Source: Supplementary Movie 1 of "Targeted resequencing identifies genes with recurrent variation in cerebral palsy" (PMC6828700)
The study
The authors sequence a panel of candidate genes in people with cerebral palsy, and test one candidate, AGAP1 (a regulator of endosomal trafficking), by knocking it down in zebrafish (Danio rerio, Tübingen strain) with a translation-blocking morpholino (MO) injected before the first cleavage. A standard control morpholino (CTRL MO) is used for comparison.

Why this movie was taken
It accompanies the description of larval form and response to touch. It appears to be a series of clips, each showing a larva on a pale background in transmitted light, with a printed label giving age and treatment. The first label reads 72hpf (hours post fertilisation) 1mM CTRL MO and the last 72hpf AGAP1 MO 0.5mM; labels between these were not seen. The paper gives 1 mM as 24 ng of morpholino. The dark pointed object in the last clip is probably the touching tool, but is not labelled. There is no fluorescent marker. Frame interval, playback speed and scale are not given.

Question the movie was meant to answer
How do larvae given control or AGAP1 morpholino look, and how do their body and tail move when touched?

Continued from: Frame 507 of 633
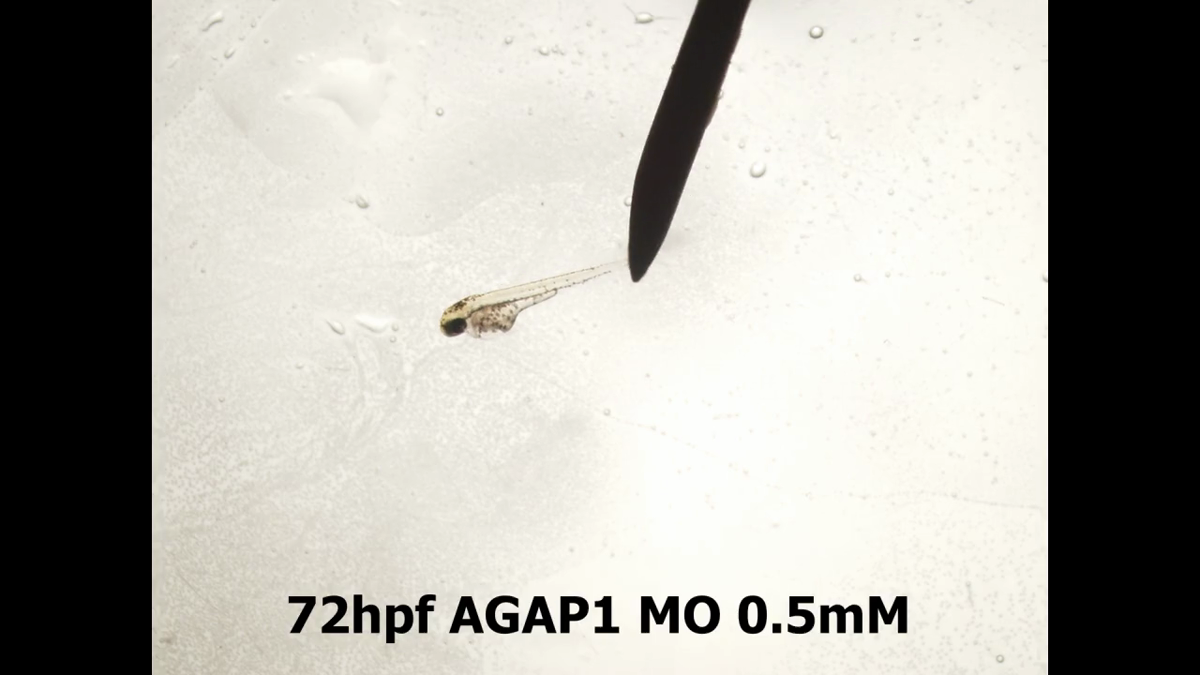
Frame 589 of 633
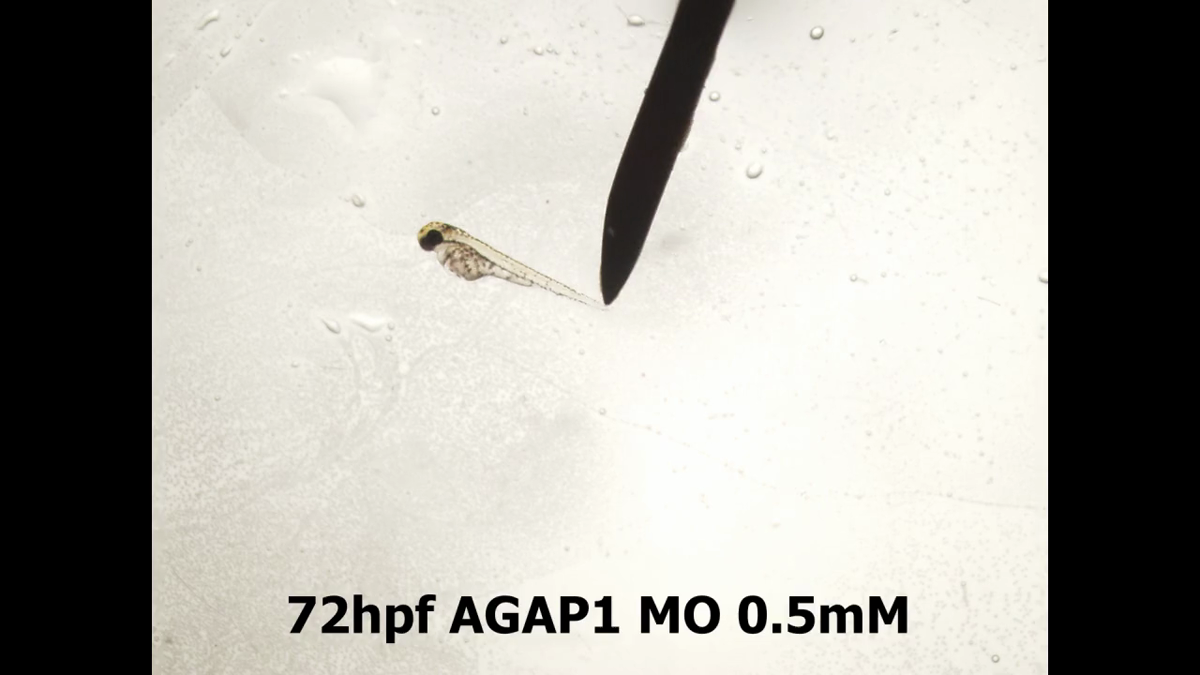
The AGAP1-morpholino larva responds to tail touch a third time and again turns without swimming away, so its sensory neurons, motor neurons and muscle remain excitable. It lies extended while the tool rests at the tail tip. It is next seen curled into a tight C toward the tool's side, its tail blurred by movement and already about a fifth of a body length clear of the tool, which has not yet lifted. The tail was therefore free and moving during this response, which makes pinning an unlikely reason for the lack of travel. By the next view the tool has withdrawn and the front end has swung further round, with a curved tail and a foreshortened trunk.

The larva then unfolds slowly with the tail free. Both eyes come to face the viewer above the yolk, and it tips back onto its side, straight and turned roughly 40 degrees; its head has moved about four tenths of a body length and its tail tip about a fifth. This face-on view again suggests that the front was pitched upward and sank passively.

Repeated turning without propulsion fits a brief motor burst or poor alternation, though unseen strokes remain possible. The tool finally returns to the tail tip, with no new bend yet visible.

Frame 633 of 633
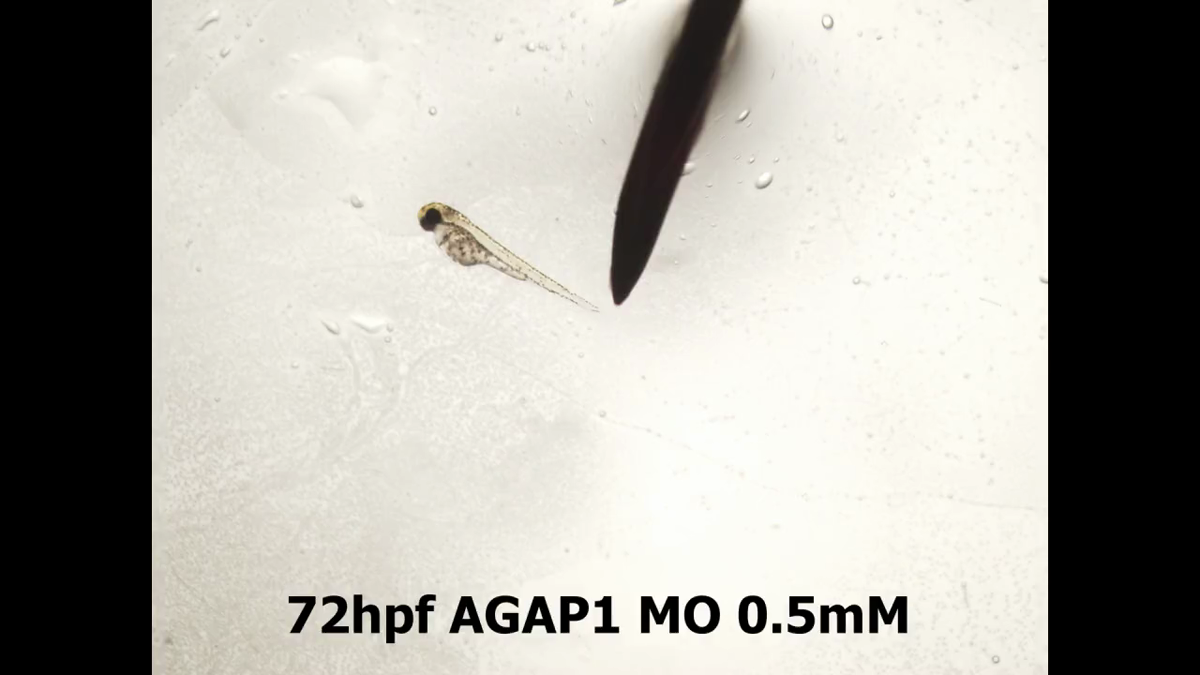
The AGAP1-morpholino larva answers a fourth tail touch with another strong contraction, but again fails to turn it into an escape swim. It is still extended as the tool first presses across the tail tip; moments later its head and yolk are folded together and blurred, and the tail is blurred too. The tail is therefore moving, so alternating strokes may occur, but they produce little net travel. As the tool lifts off, the larva is already extended with both eyes in view, then tips back onto its side close to where it began.

Four responses argue against rapid habituation or exhaustion of the sensory-to-muscle route. The control's single touch instead drove it out of view. Too brief a burst, or poor left-right coordination in hindbrain or spinal circuits, probably explains the difference, but side-lying and unmatched touches could contribute. One larva per treatment cannot tie it to AGAP1 loss. The clip ends with the tool just short of the tail.

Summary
At three days, touch neurons in zebrafish skin excite hindbrain and spinal circuits, whose motor neurons bend the trunk and then drive alternating tail strokes. The movie gives no frame interval, so times are frame numbers. Each view is repeated for about six frames, so movements are seen only at those steps, and latency or tail-beat rate cannot be read.

The control-morpholino larva rested from frame 1 and ignored the nearing tool (about 75–153). It tipped slightly at 155, probably passively, as the tool seemed to enter the water. After its tail was pressed (175), it was about 0.8 body length away in the next view (181), at least 1.4 further on by 187, out of view by 193, and had not returned by 259.

The AGAP1-morpholino larva, shown from 261, also rested until touched. It answered four tail touches (first seen at 395, 463, 527 and 601) with strong bends or turns, but each time its head ended only about 0.1–0.4 body length from where it began, extended and usually on its side. Its skin-to-muscle route therefore works, but it did not produce effective propulsion. Poor left-right alternation or a motor burst that is too brief probably explains this. Pinning may have limited the first two responses, while the tail stayed at the tool, but in the third the tail was free and moving (527), and the larva never left after release.

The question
The movie answers this partly. Both larvae have pigmented eyes, melanophores, remaining yolk and nearly straight, tapering tails (frames 1, 261, 413), so no gross axis defect is visible. They look similar in length if the magnification was the same; their different poses prevent comparison of yolk size.

When touched, the control curves into an S and swims away (181–187). The AGAP1-morpholino larva folds or turns sharply, then straightens with little net travel (395–413, 463–495, 527–577, 601–615). Part of that slow straightening is probably the pitched-up head sinking rather than muscle relaxing. The difference in outcome is clear, but its cause is not. The movie shows one larva per treatment, at different doses and with unmatched touches, and tail strokes are too fast to resolve. It cannot establish an AGAP1 effect.

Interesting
1. Contraction without propulsion. The AGAP1-morpholino larva bends strongly but barely travels, even with its tail free, which could place a defect in hindbrain or spinal pattern generation, downstream of touch sensing. Motor output is another candidate: fly mutants of the AGAP1 counterpart have smaller motor axon terminals (PMC10548112). Confidence in the behaviour is high, in the location low. Test with high-speed video of matched touches in many larvae, paired motor-nerve recordings from both sides, and rescue by morpholino-resistant AGAP1 mRNA.

2. Persistent responsiveness. Four touches each evoked a strong response, arguing against rapid synaptic fatigue, which impaired endosomal recycling might have caused. Confidence is moderate: touches were few, uneven and had no control series, and the tool also lay at the tail tip without effect in several views. Test with calibrated repeated touches at fixed intervals, scoring bend angle and latency in both groups.

3. Side-lying after each response. The AGAP1-morpholino larva repeatedly tips onto its side, though it rolled partway back before the second touch (425–457), probably as the tool moved the water. This could reflect weak vestibular or postural control, but an uninflated swim bladder is at least as likely. Confidence in a defect is low. Test righting and vestibulo-ocular reflexes at three and five days, scoring swim bladder inflation.

